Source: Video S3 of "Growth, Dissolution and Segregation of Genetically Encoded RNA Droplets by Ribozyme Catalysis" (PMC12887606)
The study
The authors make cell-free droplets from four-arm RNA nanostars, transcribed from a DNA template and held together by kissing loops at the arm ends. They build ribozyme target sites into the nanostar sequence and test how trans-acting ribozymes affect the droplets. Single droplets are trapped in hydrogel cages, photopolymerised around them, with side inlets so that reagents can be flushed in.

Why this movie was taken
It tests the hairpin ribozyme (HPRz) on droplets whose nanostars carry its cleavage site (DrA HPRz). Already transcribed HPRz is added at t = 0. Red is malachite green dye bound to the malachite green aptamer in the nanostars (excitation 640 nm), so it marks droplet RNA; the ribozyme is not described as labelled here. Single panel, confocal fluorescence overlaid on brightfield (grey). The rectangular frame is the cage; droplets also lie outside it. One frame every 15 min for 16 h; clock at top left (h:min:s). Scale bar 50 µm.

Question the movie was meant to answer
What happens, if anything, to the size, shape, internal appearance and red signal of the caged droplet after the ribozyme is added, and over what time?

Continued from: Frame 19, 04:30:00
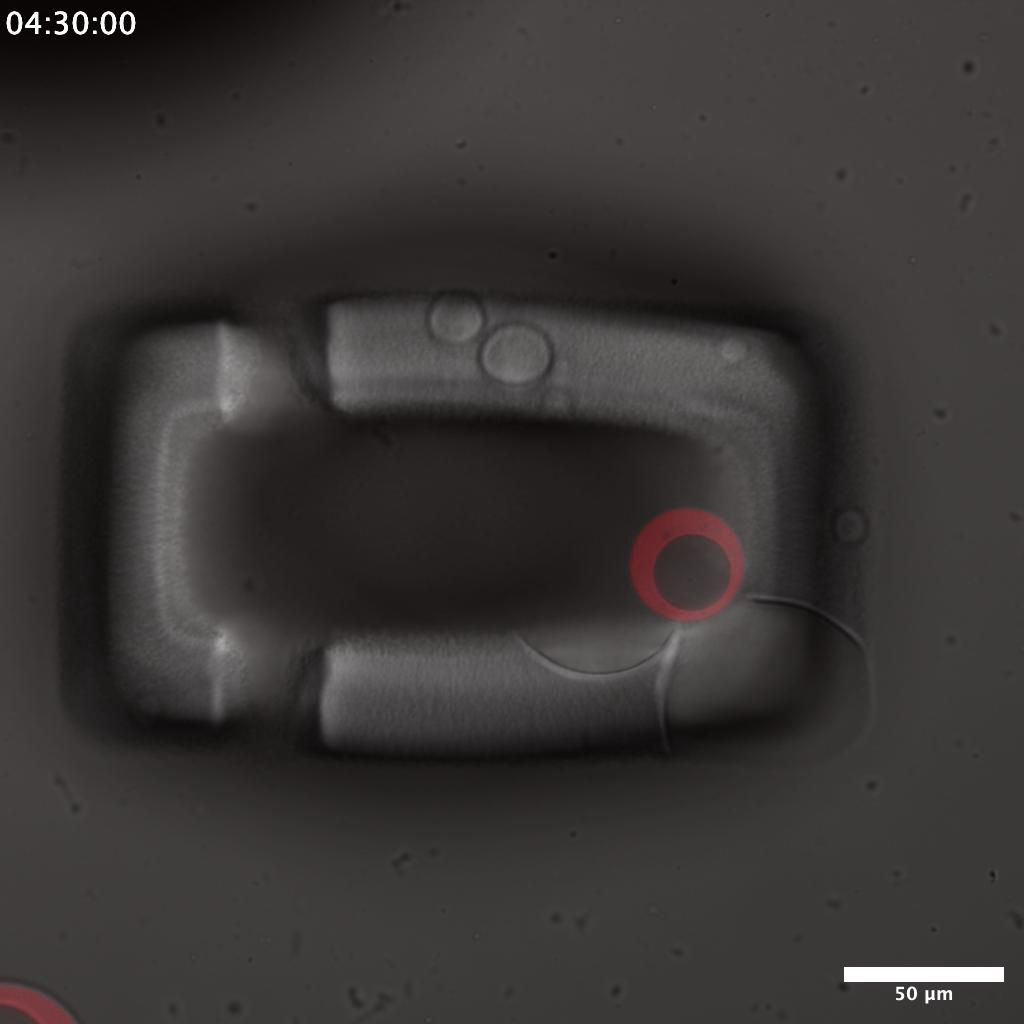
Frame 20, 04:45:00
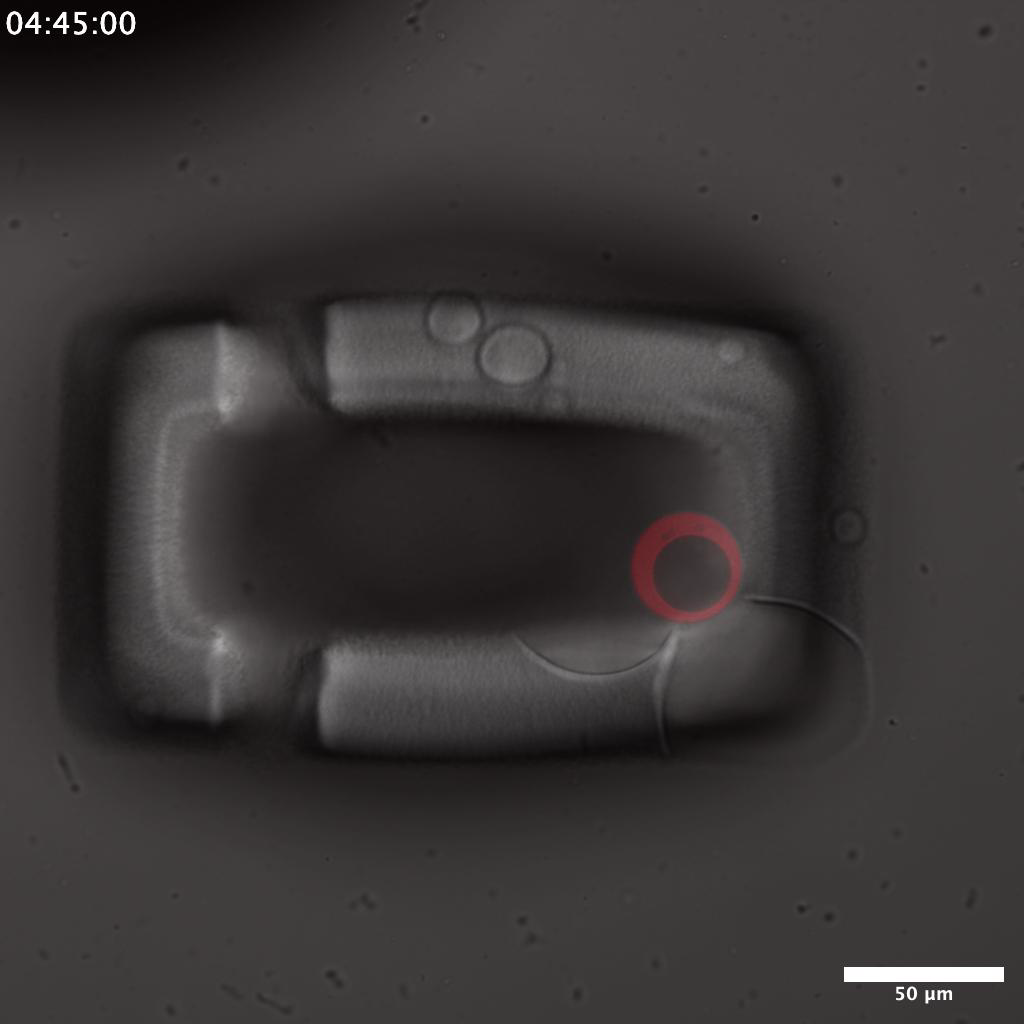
The hollow nanostar shell keeps losing RNA, mainly from its outer side. The droplet shrinks from about 35.5 to 34.5 µm across while the cavity stays at about 23–24 µm, so if both are spheres cut near their middles, the dense phase loses roughly 10–15% of its volume in 15 minutes. Ribozyme cutting is probably still releasing fragments that diffuse into the surrounding solution. The steady cavity means either that little RNA dissolves into it, or that fragments entering it are balanced by material leaking out through the wall.

The shell thins most on its thick side, from about 8.6 to 7.7 µm, while the thinnest wall, about 3 µm, is unbroken. The remaining kissing loops therefore still make a continuous network, and surface tension keeps both faces round. A faint dark patch in the thick part may be a few new fragment-rich pools, which would mean that fragments there still build up faster than they escape, though none grows into a clear cavity yet.

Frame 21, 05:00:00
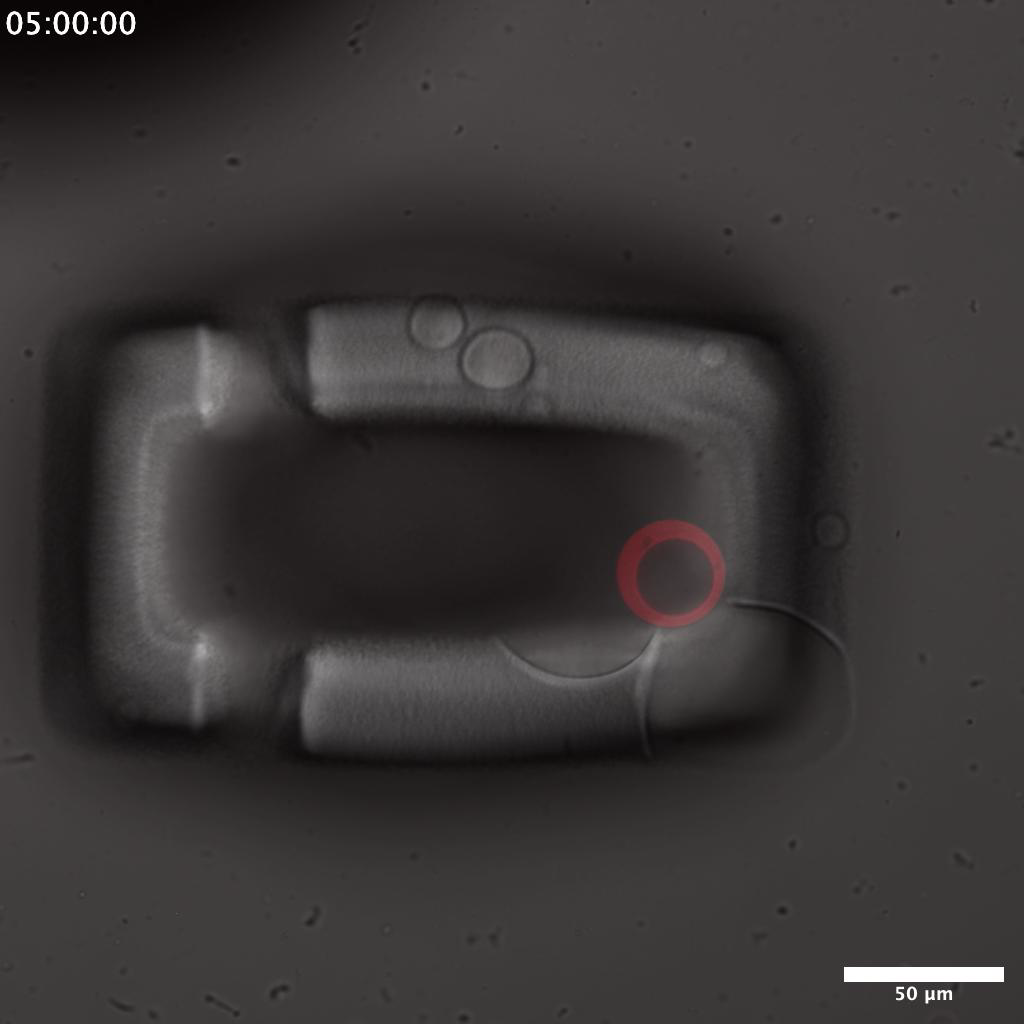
The nanostar shell goes on losing RNA at much the same pace, again mainly from outside. The droplet shrinks from about 34.5 to 33.7 µm while its cavity stays at 23–24 µm, so the dense phase loses perhaps another 7–9% of its volume if both are spheres. A single step this small is close to the measurement error, but it continues the loss of the previous interval.

The thick side thins from about 7.7 to 6.9 µm, whereas the thin side holds at a little over 3 µm, so the cavity's centre moves closer to the droplet's. This is what would happen if nanostars are cut throughout the shell, because a thicker wall then releases more fragments through each unit of surface. The thin wall has not ruptured, so the surviving kissing loops still join the stars into a continuous liquid layer. The faint patch in the thick part does not become a clear cavity, which weakens the idea that new fragment-rich pools are growing there. The shift of the droplet matches that of the cage, so it is field drift.

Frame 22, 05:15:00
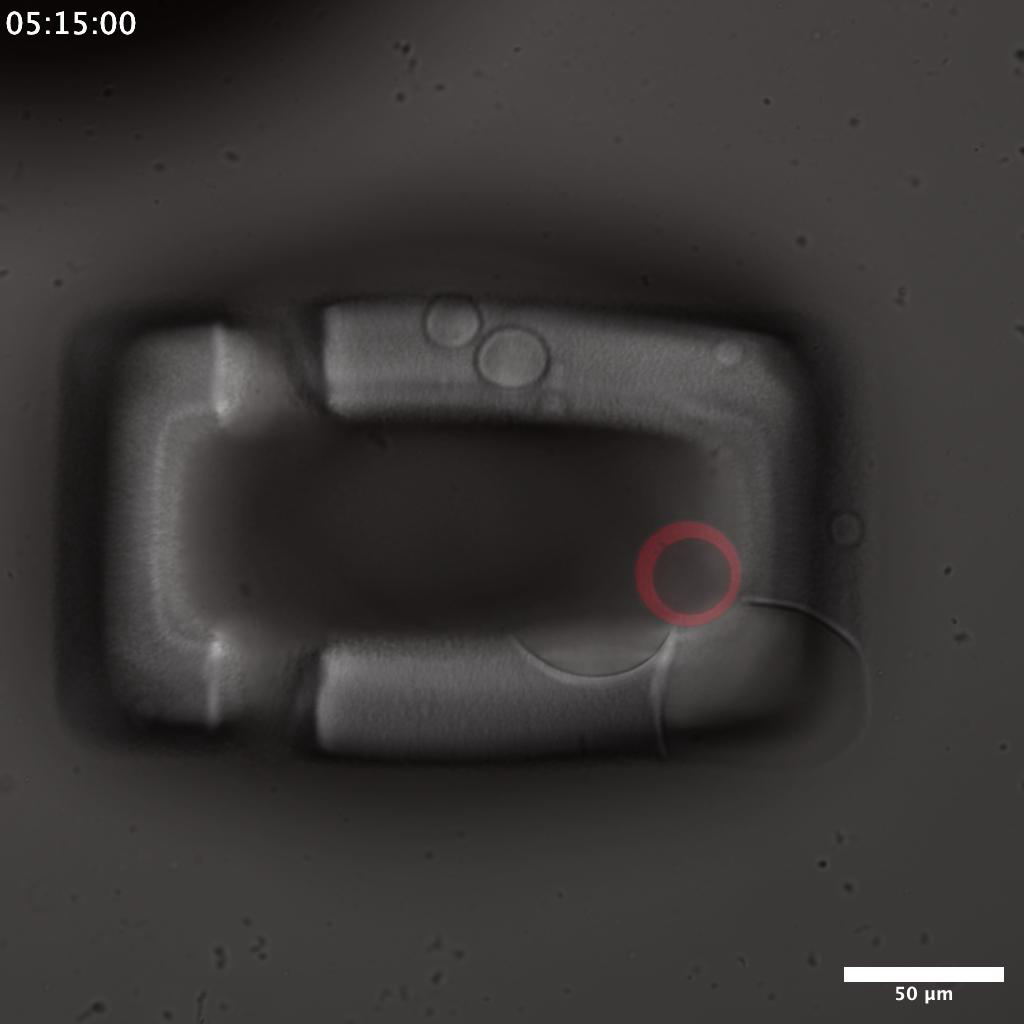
The nanostar shell is thinning steadily from outside and becoming more even. The droplet falls from about 33.7 to 33 µm across around an unchanged cavity of 23–24 µm, so the dense phase loses roughly another tenth of its volume if both are spheres. Three such intervals in a row make this a real rate rather than measurement error.

The thick side thins from about 6.9 to 5.9 µm. The thinnest wall is still about 3 µm, although the thinnest point has moved round the shell, and the pool is now little more than 1 µm off center. If cutting alone thinned each part of the wall in proportion to its thickness, the thin side should also have lost about a fifth since 04:45. That it has not suggests that some dense RNA flows there, or that the droplet has turned so that the focal plane cuts it differently.

Both faces stay round and the ring is unbroken, so enough kissing loops survive to hold a continuous liquid layer. The faint patch has left no cavity, making new pools there less likely.

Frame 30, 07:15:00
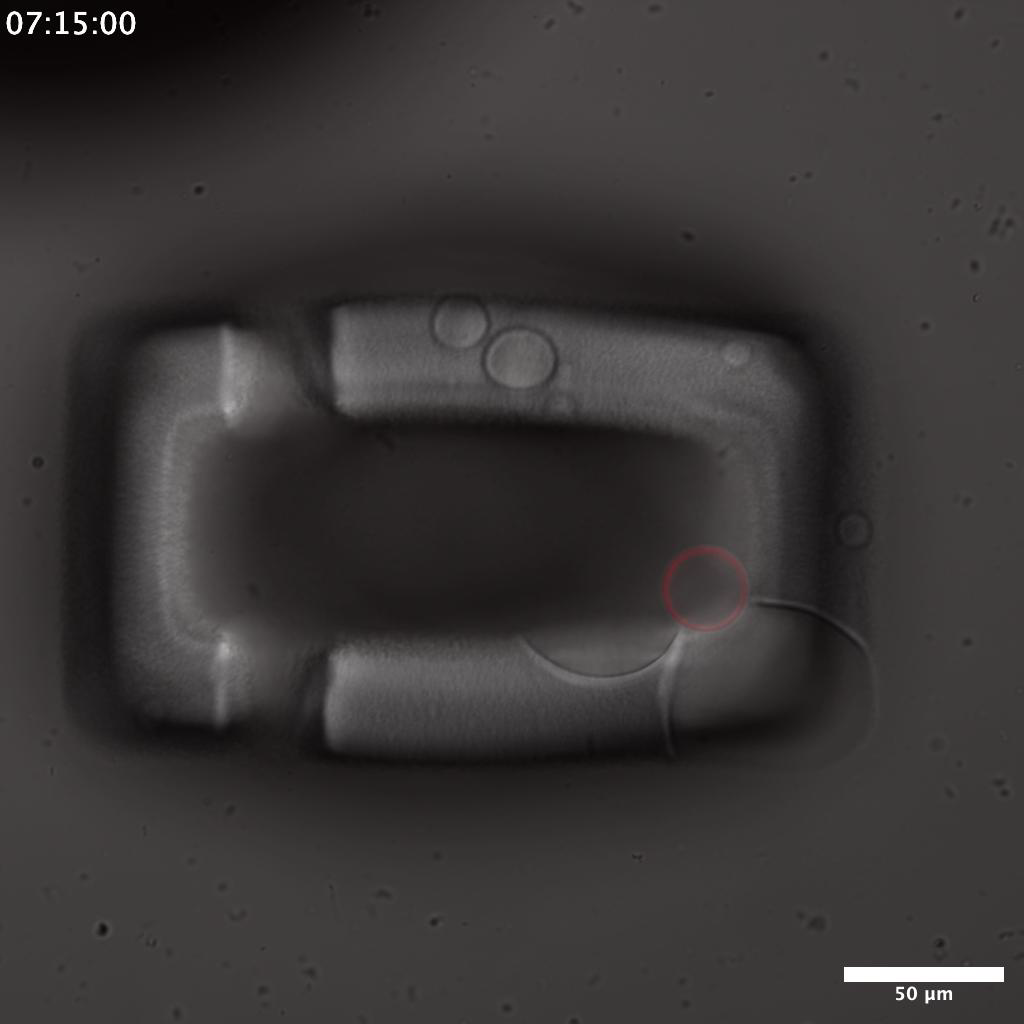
The nanostar shell is losing most of its remaining RNA from its outer side, leaving a thin skin around the pool. The droplet shrinks steadily from about 33 to 27 µm across. The cavity stays near 23–24 µm until about 06:15 and then starts to contract, to roughly 22 µm, while the wall thins from about 4.7 to perhaps 2 µm, near the limit of what the image can resolve. If both faces are spheres, well over half of the dense phase is gone, possibly three quarters.

Ribozyme cutting probably continues, with fragments escaping outward. Surface tension should squeeze the cavity smaller, so its constant size until 06:15 suggests that trapped fragments held water there osmotically, as in enzyme-cut DNA droplets (PMC10275875), or that RNA entering offset leakage. The late contraction suggests that the thinned wall has begun to leak faster than the pool is refilled.

The wall remains slightly uneven at 06:00 but then becomes even and stays unbroken, so surviving kissing loops still join a liquid film. Its aptamer signal falls sharply, partly because so thin a wall may not fill the optical section, so dimming alone cannot show a less dense network.

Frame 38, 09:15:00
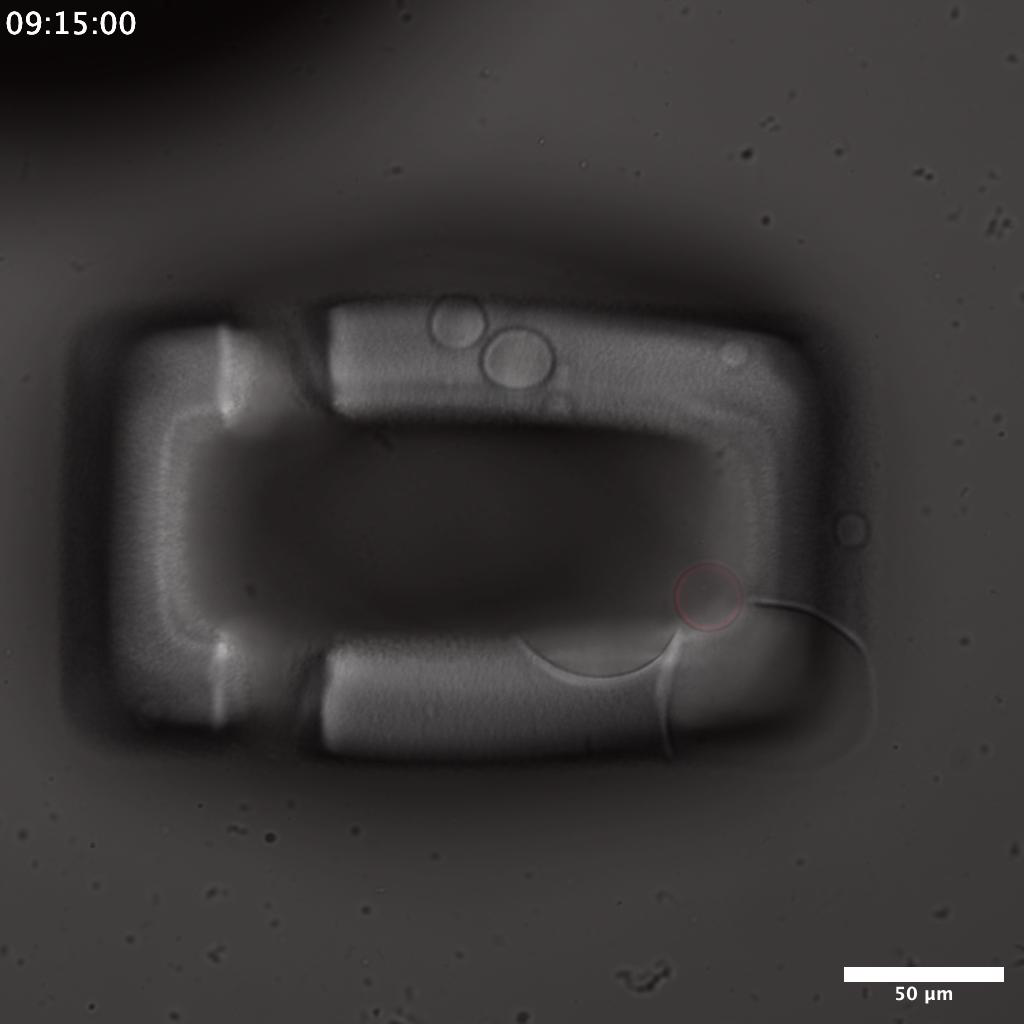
The nanostar shell is now shrinking as a whole, with its pool contracting along with the wall. The ring falls from about 27 to 22 µm across, somewhat over 40% of the enclosed volume if spherical, smoothly but with slowing steps, so the pool is losing liquid. Water and cut RNA probably leak through the thin film while surface tension pulls it inward. The osmotic support I suggested at 07:15 is therefore failing, if it existed. The droplet could also have moved vertically, so that the focal plane cuts a smaller cap, but the rim stays sharp throughout.

The aptamer signal falls clearly by 08:30 and is barely visible by 09:15. The wall is now too thin to measure, so loss of dense RNA probably explains much of this, although bleaching and partial filling of the optical section prevent a reliable estimate. The ring stays round, with no visible gap or collapse: the surviving kissing loops apparently still hold a liquid film that thins and contracts rather than bursting.

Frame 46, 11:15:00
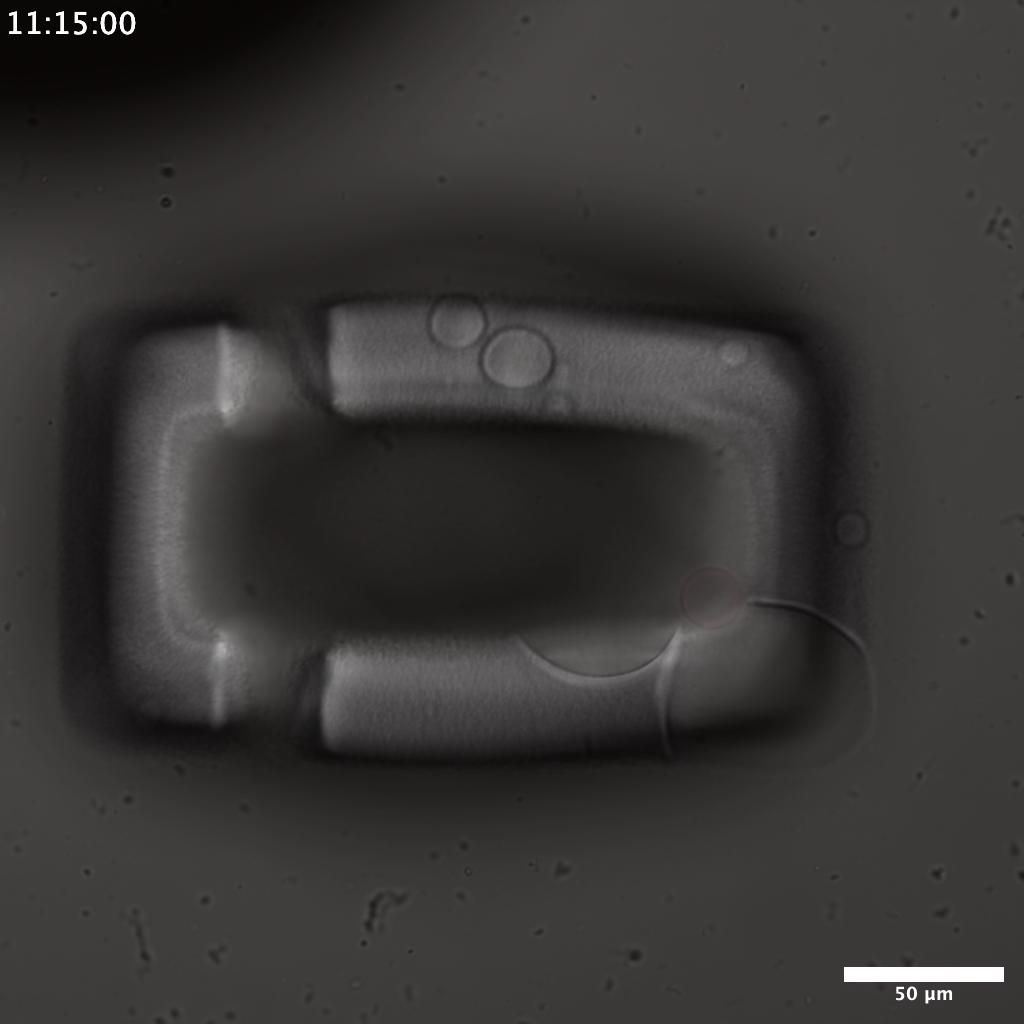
The nanostar shell has lost nearly all of its detectable aptamer signal, while its contraction goes on more slowly. Its transmitted-light rim goes from about 21 to 19 µm across, a loss of roughly 30% of the enclosed volume if spherical, compared with about 4 µm over the previous two hours. The fluorescent ring fades gradually and by 11:15 is a faint round patch.

Ribozyme cutting and escape of fragments probably continue to thin the film, leaving few folded, dye-binding nanostars. A very thin or loosened wall would no longer stand out from the parts of the shell above and below the focal plane. Bleaching may add to the fading. The cage stays in similar focus, which argues against a large focus shift, although the droplet itself could have moved vertically.

The rim in transmitted light is still a complete circle, and its size falls smoothly without a sudden collapse. Some kissing-loop network therefore probably survives as a closed film that leaks slowly, although a small pore would not be seen. Why the contraction slows is unclear; part of it is geometric, since a smaller sphere has less surface to leak through.

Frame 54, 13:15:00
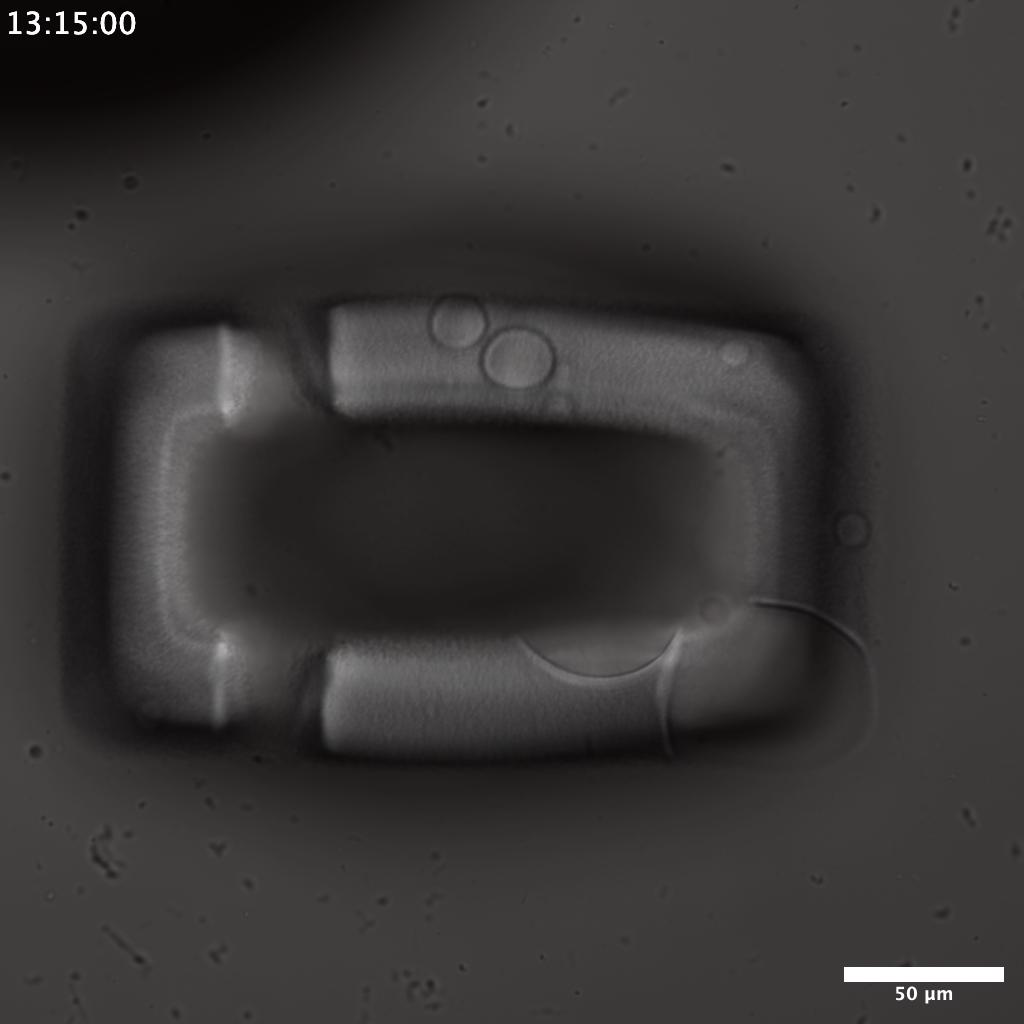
The nanostar shell has collapsed in a single interval, leaving a small, faint body. It shrinks only slowly until 12:00, from about 19 to 17 µm across. By 12:15 it measures about 10 µm, roughly 80% less enclosed volume if spherical, and then it shrinks slowly again, to 8–9 µm by 13:15. So sudden a change after hours of slow contraction points to rupture: the thinned film probably opened, the pool emptied, and surface tension gathered what was left. Vacuoles in enzyme-cut DNA droplets also end by popping, followed by rapid deflation (PMC10275875). The opening itself falls between frames, so fast leakage without a visible tear, or a vertical shift of the droplet, cannot be ruled out.

The remnant has a round rim but only a trace of aptamer signal. Gathering the film into a smaller area should concentrate its RNA, so little folded, dye-binding RNA can have remained in it, with bleaching possible. During the collapse the side nearest the cage wall hardly moves while the opposite side recedes, as if the shell touched the wall there. Afterwards the remnant shifts by a few micrometres, so it is not firmly attached. The cage's focus is unchanged.

